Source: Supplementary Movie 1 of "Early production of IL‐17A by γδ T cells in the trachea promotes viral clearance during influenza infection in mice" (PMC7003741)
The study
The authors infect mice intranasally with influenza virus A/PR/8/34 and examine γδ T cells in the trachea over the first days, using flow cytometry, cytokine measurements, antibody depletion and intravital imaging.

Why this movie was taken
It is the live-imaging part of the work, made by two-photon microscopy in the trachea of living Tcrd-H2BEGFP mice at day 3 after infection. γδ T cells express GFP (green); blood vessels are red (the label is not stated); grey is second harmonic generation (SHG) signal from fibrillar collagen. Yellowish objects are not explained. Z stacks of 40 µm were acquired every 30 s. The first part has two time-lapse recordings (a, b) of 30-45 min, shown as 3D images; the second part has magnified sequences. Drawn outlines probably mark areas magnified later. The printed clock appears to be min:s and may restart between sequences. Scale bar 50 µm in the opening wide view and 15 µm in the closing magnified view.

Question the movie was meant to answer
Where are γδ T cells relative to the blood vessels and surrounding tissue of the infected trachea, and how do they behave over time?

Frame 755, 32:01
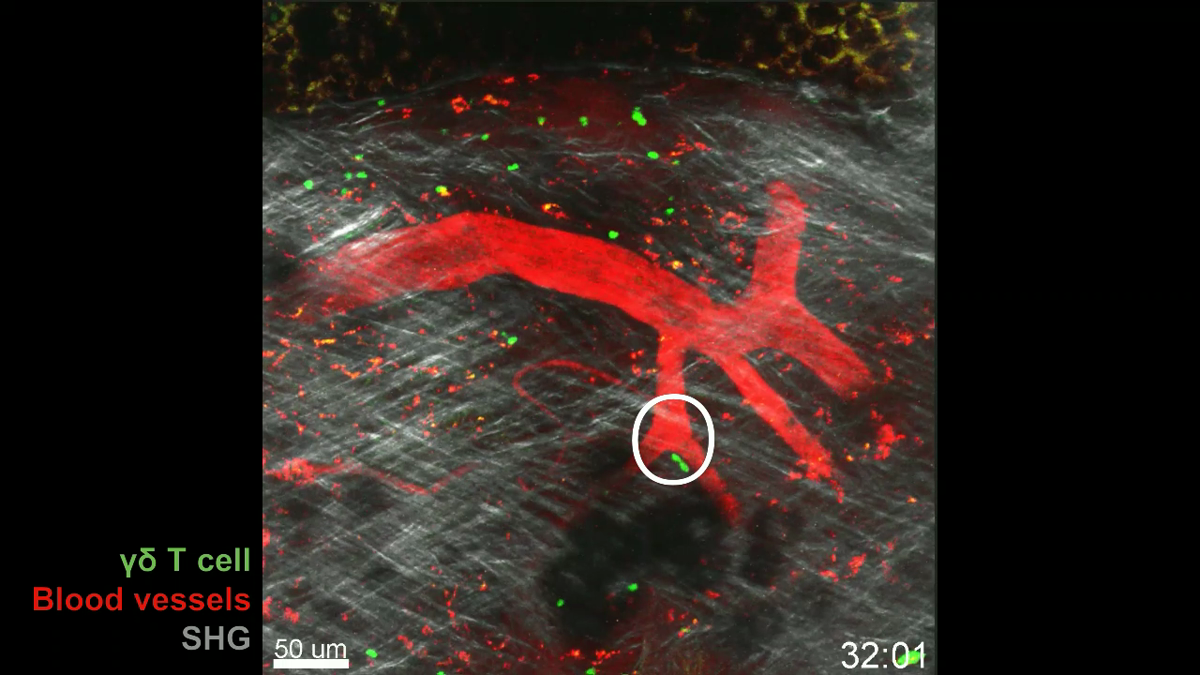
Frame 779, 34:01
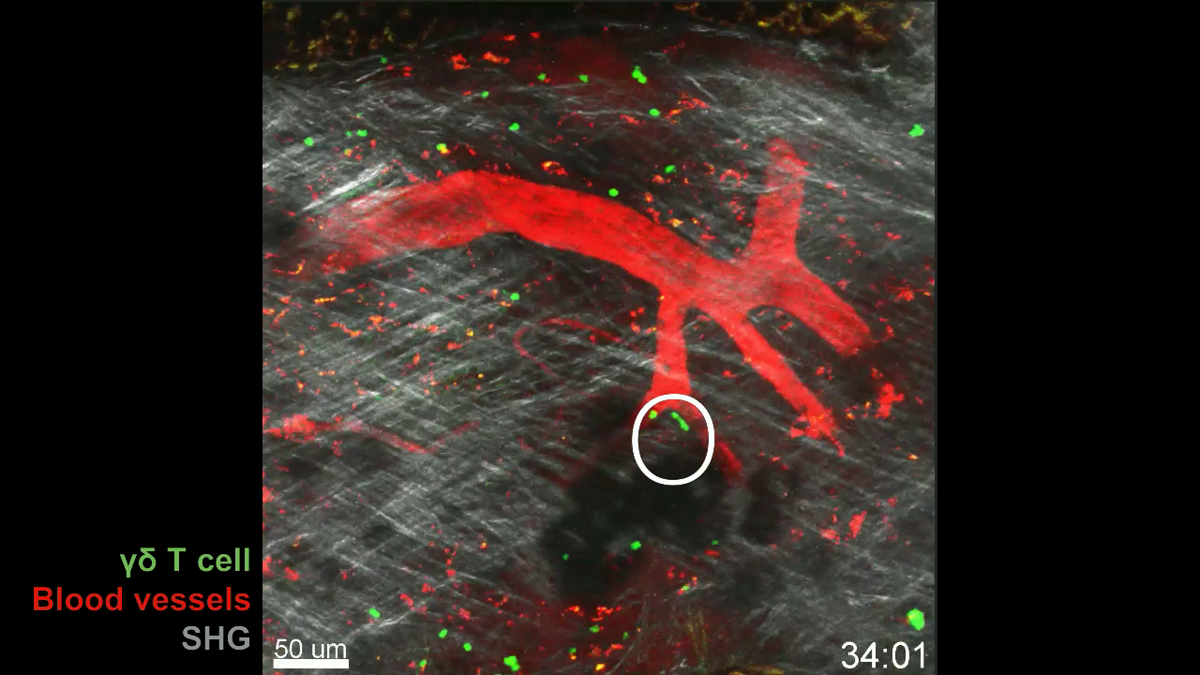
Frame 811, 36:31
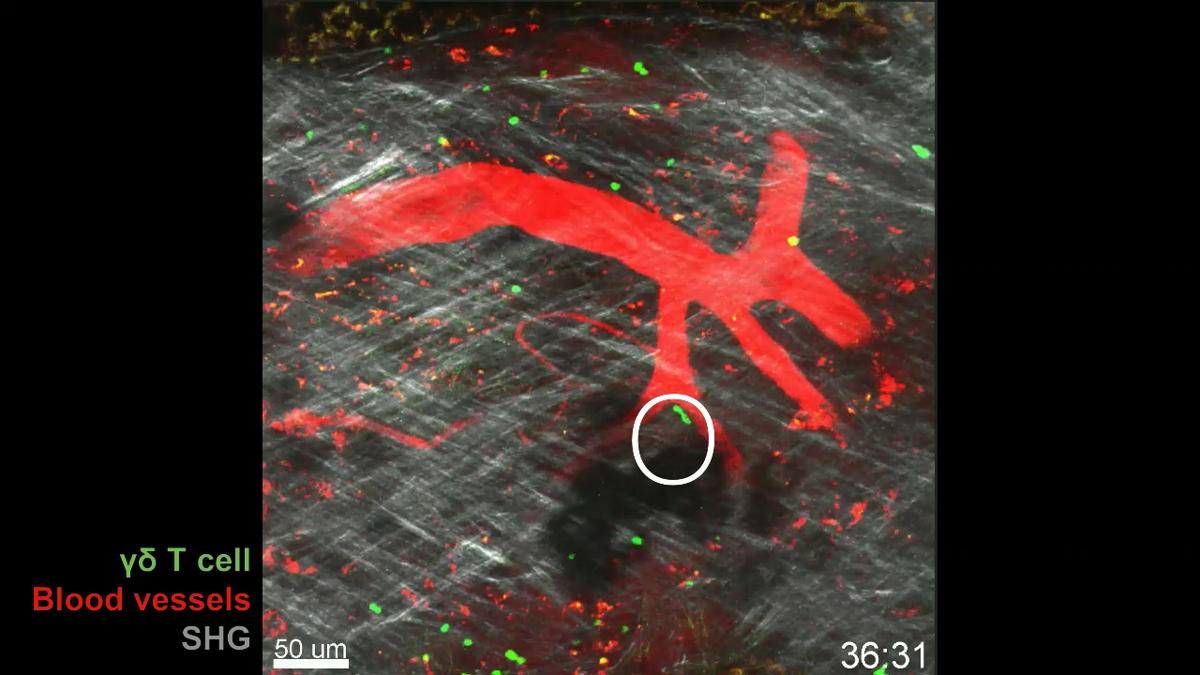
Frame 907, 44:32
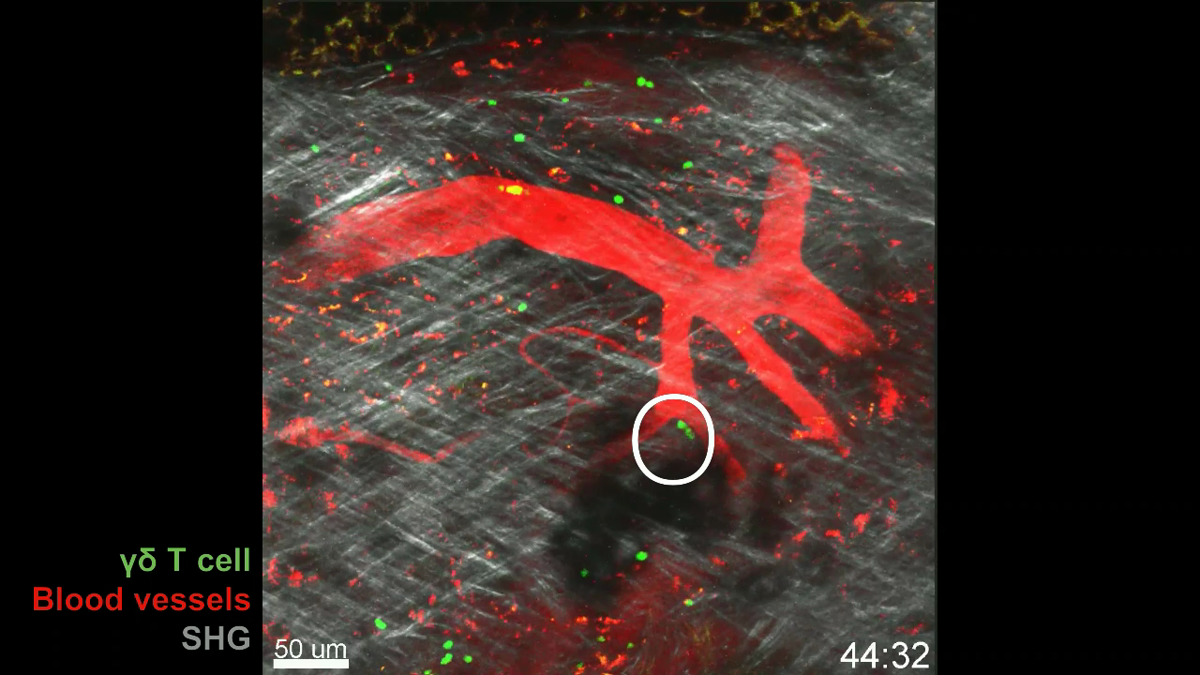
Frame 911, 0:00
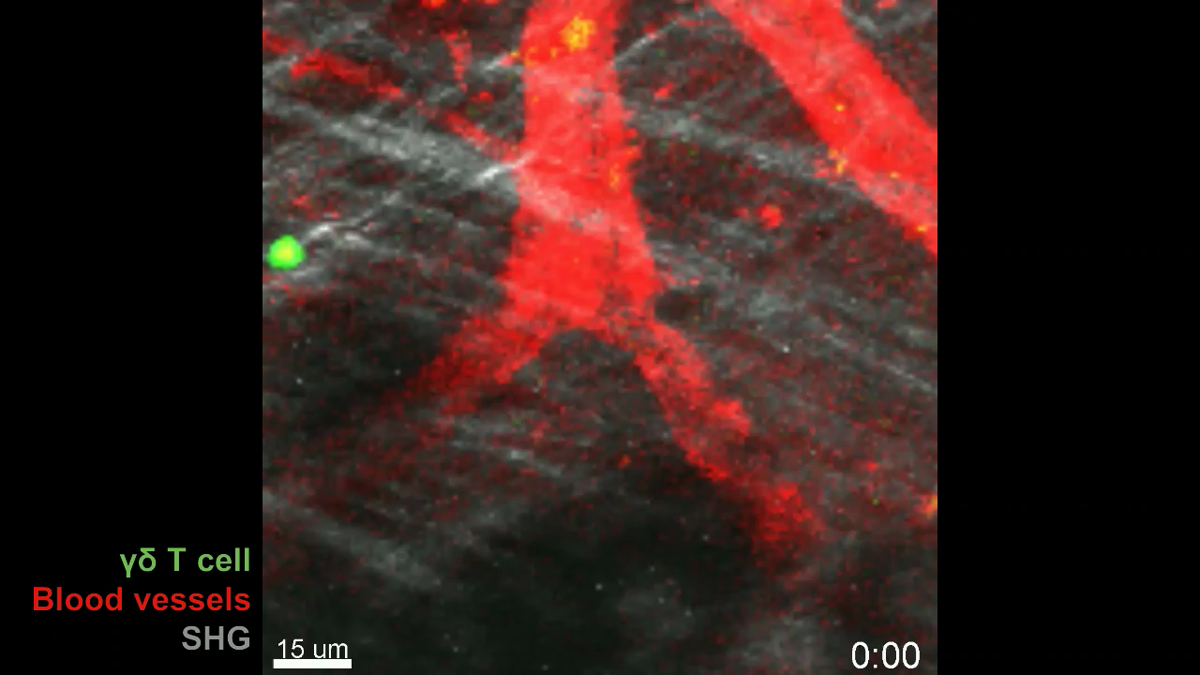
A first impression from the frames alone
An arrested γδ T cell seems to let go, be recaptured and crawl far along the trunk. A mixed-signal body holds on the branch from 35:31 to 38:31. In following frames a body lies nearer the junction, then some 70 µm along the trunk, then covers roughly 100 µm more by 44:32 with bursts. Its position advances in order while the vessel hardly shifts. Arrest is often drawn as the step before exit, but here it seems reversible. I infer an intravascular search mode, like the patrolling described for other leukocytes. Identity across the 30 s gaps is not certain, and flow direction is unknown.

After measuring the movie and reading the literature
A stuck γδ T cell lets go, sticks again
In an infected mouse windpipe, one γδ T cell (1 of 4 clearly held cells in the recording) stuck to a vessel wall for about 3 minutes, came loose, was next seen about 70 µm further on, and then slid about 100 µm along the wall, probably with the blood flow, so for this cell sticking did not lead straight to leaving the blood.

A leukocyte leaving the blood is usually drawn as rolling, stopping, crawling a little and crossing the wall. The first reader saw a cell that seemed to undo the stop. For one cell the pixels bear this out.

What could not be tested comes first. The file is a projection at 30-s intervals, so lumen position, flow, rolling versus crawling, and adhesion molecules are all unmeasured.

What is seen: in the second recording a round yellow body sits where an upper side branch meets the trunk from 35:31 to 38:31, moving no more than 2.2 µm per step, which is tracking noise. In the next stack it is replaced by an 18 µm streak pointing into the trunk and the site is empty. Thirty seconds later one body lies 70 µm along the trunk. It then makes ten steps, ten of ten the same way, mostly 5-11 µm with bursts of 20 and 27 µm: 107 µm of path for 106 µm net. Stationary cells vary by less than 2 µm. The body stays yellow while passing a pure green cell outside the vessel. A dim second spot appears in one of the creep frames, so other cells do pass, but it is less than half the size and off the track.

How common is it? Four bright bodies are held for at least three time points on vessels in this recording. One exits, which is the paper's event. One is this cell. Two vanish within one 30-s step, consistent with release but not followed. Three dimmer bodies are also lost.

Flow direction is inferred from one event. A body at the Y-shaped fork at 35:01 is gone at 35:31, when a row of about a dozen spots runs from that branch's mouth along the trunk to the left. The simplest reading is one rolling cell caught in successive planes, with flow from branches into the trunk. The studied cell moves the same way.

Reversible arrest is therefore supported for one cell; an intravascular search mode is not. Microvessel patrolling is described as mostly flow-independent and winding, and T cells as preferring to move against flow. Slow or stop-and-go rolling fits best, yet the speed overlaps crawling and body stretching did not follow step size.

The paper reports only extravasation; its Figure 3A and supplement page 5 show one of the vanishing held bodies without comment. Transient adhesion is known for T cells in kidney and arrest and crawling in brain vessels. What remains new is the cell type, the place and the full sequence in one cell. Single-plane imaging at one second or faster, with flow lines, would decide.

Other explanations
1. Different cells in succession. For: other bodies occur in the trunk, including a dim second spot at f886, and the hop was not watched. Against: that spot is under half the area, dimmer and off the track; the hold site empties in the same stack as the streak; 10 of 10 ordered steps. About 14% for the hop, about 4% for the creep.
2. Extravascular or perivascular cell over or under the vessel. For: a projection cannot prove the lumen; late track is 4-6 µm from the upper edge. Against: streak and 70 µm in 30 s; colour stays yellow beside a pure green outside cell. About 10%, more for the creep alone than for the hop.
3. Drift, refocus or projection artefact. Against: controls stable to 2 µm. About 1%.
4. Another GFP-like or autofluorescent cell. Tissue debris is orange and irregular; this body is round with G above 215. About 4%.
5. True patrolling or search. Not excluded; about 10%.

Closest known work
Nearest: PMC5821889 (opened, passages): CD4 T cells in glomerular capillaries adhere transiently (about 4 min; effector about 13 min) and about 20% crawl at about 9 µm/min. Same: temporary hold and movement inside the vessel at similar speed. New here: γδ T cell, tracheal vessel, infection, and a hold-release-recapture sequence in one cell.
PMC5742122 (opened, passages): monocyte patrolling 9-36 µm/min, mostly flow-independent in microvessels; T cells preferentially move against flow. Differs in cell type and apparent direction.
PMC5131904 (opened, passages): CD8 T cells slowly roll, crawl and arrest in brain vessels; anti-LFA-1/VLA-4 displaces them. Release there is by antibody.
PMC10151683 (opened, passages): Th1/Th17 rolling and arrest in leptomeningeal venules.
PMC7527534 (opened, passages): iNKT patrolling in liver sinusoids without directional bias; notes liver γδ T cells need visualising.
PMC5429620, PMC4366375: abstracts only, tracheal imaging of other behaviours.
Ten title/abstract searches found no γδ T cell rolling or crawling in tracheal vessels; the corpus is limited.

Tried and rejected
My first draft said there were never two bodies during the series; a check shows a dim second spot at f886, so this is withdrawn. Elongation as proof of rolling in the creep failed (rho 0.15, p 0.68, n = 10). Automatic linking gave 50 tracks, 6 of 3 or more time points, but split the studied cell in pieces and missed it at f886 and the Y-fork body, so counts were completed by eye and are not a rate. A faint body (R 154, G 198) on the lower-right branch moved about 15 µm toward the junction over f715-751; too dim to identify. Drift, refocus and repeated frames were rejected as causes. Recording a: too crowded to track.

